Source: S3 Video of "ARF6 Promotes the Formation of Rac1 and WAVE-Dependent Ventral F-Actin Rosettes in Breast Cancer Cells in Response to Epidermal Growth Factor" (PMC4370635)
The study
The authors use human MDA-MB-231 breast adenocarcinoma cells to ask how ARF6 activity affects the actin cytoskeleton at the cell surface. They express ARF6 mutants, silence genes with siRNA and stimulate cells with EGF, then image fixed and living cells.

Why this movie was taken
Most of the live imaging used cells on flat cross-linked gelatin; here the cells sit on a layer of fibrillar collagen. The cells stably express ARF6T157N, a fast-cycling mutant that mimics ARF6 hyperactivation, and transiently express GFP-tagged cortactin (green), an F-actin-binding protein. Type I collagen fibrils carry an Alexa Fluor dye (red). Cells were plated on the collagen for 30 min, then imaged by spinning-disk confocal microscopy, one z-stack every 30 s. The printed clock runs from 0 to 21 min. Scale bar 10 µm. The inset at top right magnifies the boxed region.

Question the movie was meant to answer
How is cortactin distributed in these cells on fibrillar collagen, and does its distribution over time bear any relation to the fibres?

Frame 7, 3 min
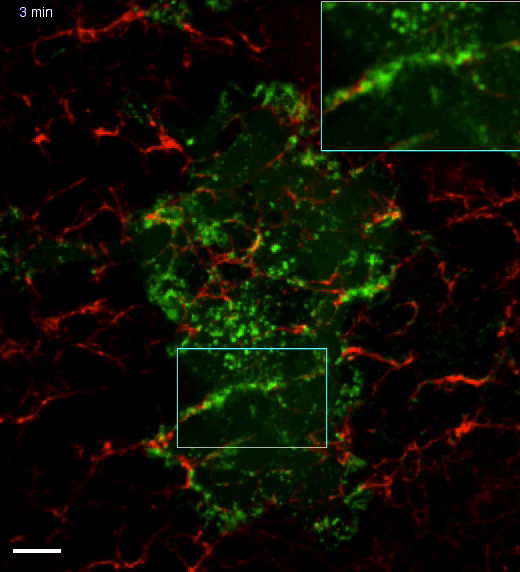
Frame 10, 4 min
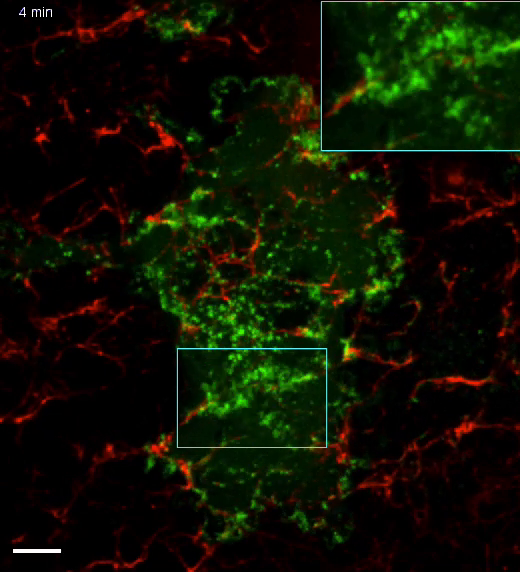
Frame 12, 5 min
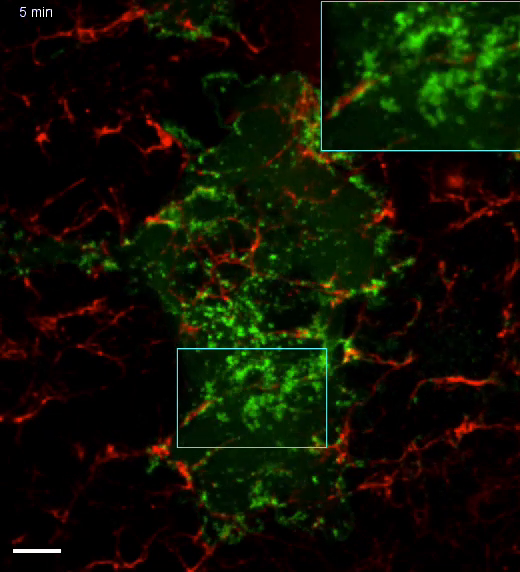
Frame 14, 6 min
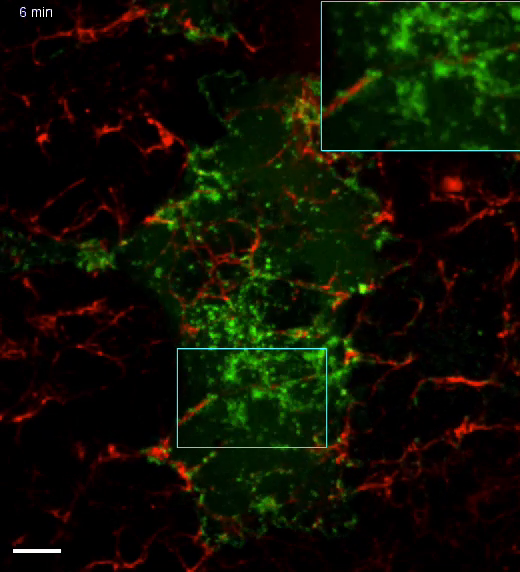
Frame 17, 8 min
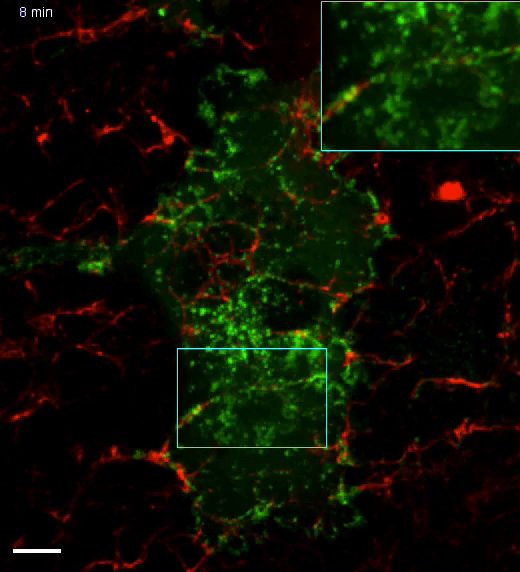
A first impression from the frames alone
One collagen fibril is loaded and emptied of cortactin three times, like an excitable medium with a recovery time. Cortactin lines the fibril near 3 min, spreads off as fronts, returns at 8-10 min, leaves by 13 min, and returns at 15-18 min with a ring. The fibre persists throughout, so contact alone does not set cortactin level. A cell-side state seems to decide when the contact is permissive. Known excitable Arp2/3 waves show front assembly with trailing disassembly; a fixed extracellular fibre acting as a repeat pacemaker would be a notable extension. The role of hyperactive ARF6 is inferred, as no control is shown.

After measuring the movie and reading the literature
Cortactin returns repeatedly to one collagen fibre
In one breast cancer cell, the actin-binding protein cortactin coats a collagen fibre, moves off it as waves, coats most of it again about seven minutes later and finally coats one end, so the fibre is a strong and re-used site for waves, but whether it sets their rhythm is untested.

First, what could not be tested: there is one cell and one fibril, no parental or ARF6-silenced cell on collagen, no z-data and no perturbation. Excitability, a recovery time, a permissive cell state and a role for ARF6 therefore remain untested.

What is seen: I followed the boxed fibril through all 44 frames and measured cortactin-GFP along and across it. Cortactin lines the whole fibril at 3-4.5 min, then the line splits into fronts leaving both sides at roughly 2 um/min. It returns at about 10 min and is gone by 13.5 min. At 17-19 min it returns mainly at the left end and leaves as a ring. Three loadings are resolved in 1 of 3 segments, two in the middle and one on the right. The rest of the cell stays flat, so this is not focus or exposure.

The fibril is a strong site. Mean cortactin is 63 on it versus 39-47 beside it. Paired strong events occur in 5 of 380 fibre-poor strips but in 2 of 3 fibril segments. The authors chose this fibril for display, and the cell-wide bias of wave onsets towards fibres is weak (p = 0.03 by one statistic, 0.14 by another).

Whether it sets the rhythm is doubtful. Round 1 starts on the line, but at the left round 2 arrives from membrane below, where signal peaks at 8.5-9 min before the fibril's 10 min, and round 3 enters from the cell-edge end. Fibre-poor strips also repeat, 49 of 380 at least twice, median interval 7.0 min, against 7 and 8.5 min on the fibril. That match is weak because a 21.5 min window favours such intervals. Against my reading, only 1 of 380 fibre-poor strips had three events. The survey of other ridges was uninformative: its fixed mask missed one loading of the boxed fibril itself.

The source paper reports linear recruitment and the outward wave and shows it to 6 min in S2D Fig. I found no description of the returns. Repeated firing at one site with a recovery time is known for circular dorsal ruffles (PMC4289068), matrix dependence for ventral waves (PMC3206032), and ridge guidance of waves (PMC9092214). What is left as new is reloading of one native fibril in one cell. The deciding test is onset and interval on many tracked fibrils versus matched bare membrane, in parental and ARF6-mutant cells.

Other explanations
1. Fibre as repeat pacemaker with a refractory time (about 20%). For: round 1 starts on the line; middle and right emit fronts in round 2; three events in 1 of 3 fibril segments versus 1 of 380 fibre-poor strips. Against: off-fibre arrival at the left in round 2, cell-edge entry in round 3, one resolved round on the right. Two intervals on one segment cannot measure a recovery time.

2. Cell-edge protrusion or retraction, or fibre pulling (about 10% overall, about 35% for round 3). For: the left end is at the edge, the fibril shifts during the movie and round 3 starts there. Against: middle fronts leave both ways in the cell interior.

3. Dorsal ruffle above the fibril (about 7%). Against: round 1 takes the fibril's shape. Not excludable without z-data.

4. Focus, exposure or bleed-through artefact (about 3%). Against: flat signal in the rest of the cell, no red-to-green bleed.

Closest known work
Nearest for repetition: PMC4289068 (Bernitt 2015, opened by passages): circular dorsal ruffles reappear periodically at the same position, recovery times from one minute, 6 min period in one example; read as an active medium. Differs: dorsal, fibroblasts, no fibre.
Nearest for the fibre: PMC4370635 (source, opened by passages): same cell and fibril, linear recruitment and one outward wave; later returns not described in what I read.
PMC3206032 (Case and Waterman 2011, opened by passages): ventral F-actin/integrin waves in U2OS need matrix and increase with fibronectin. Differs: uniform coating; no repeat at one site in passages read.
PMC9092214 (opened by passages): nanoridges of collagen-fibre width guide and decouple actin waves in HL60 cells. Differs: resin ridges; no repeated loading of one ridge in passages read.
PMC7140849 (opened by passages): simulated ridge concentrates actin activators, breaks and locally reverses a wave. Differs: theory, one pass.
PMC10709148 (opened; wave/oscillation search gave only one unrelated passage): invadosomes on type I collagen fibrils per abstract.
PMC4745666 (listing only): collagen fibrils induce invadosomes.
Left as new: only that one native fibril is re-loaded after discharging a wave, in one cell.

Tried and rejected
Whole-cell synchrony: no (r = -0.08; best 0.32 at a 3-frame lag).
Onset enrichment on fibres: weak, two statistics disagree, onsets not independent, not preplanned; only 6 of 65 onsets in the boxed-fibril band.
Other fibres: a check lists 11 ridges with a fixed mask, none with three peaks, five with two. One of these (ridge 42, at 194,410) lies at the mean position of the left boxed fibril itself, and the fixed mask found only two of its three loadings. The measure thus failed its positive control, and the absence of triples on the other ten (four with two peaks) is not evidence against the fibre.
Fibre change as cause: red rises are display mixing.
First S1/S2 run failed on its mask, redone with fixed regions; 1 min sampling, S2 frame mean flickers and its region includes cell edge, so only qualitative. All strips overlap and are not independent sites.

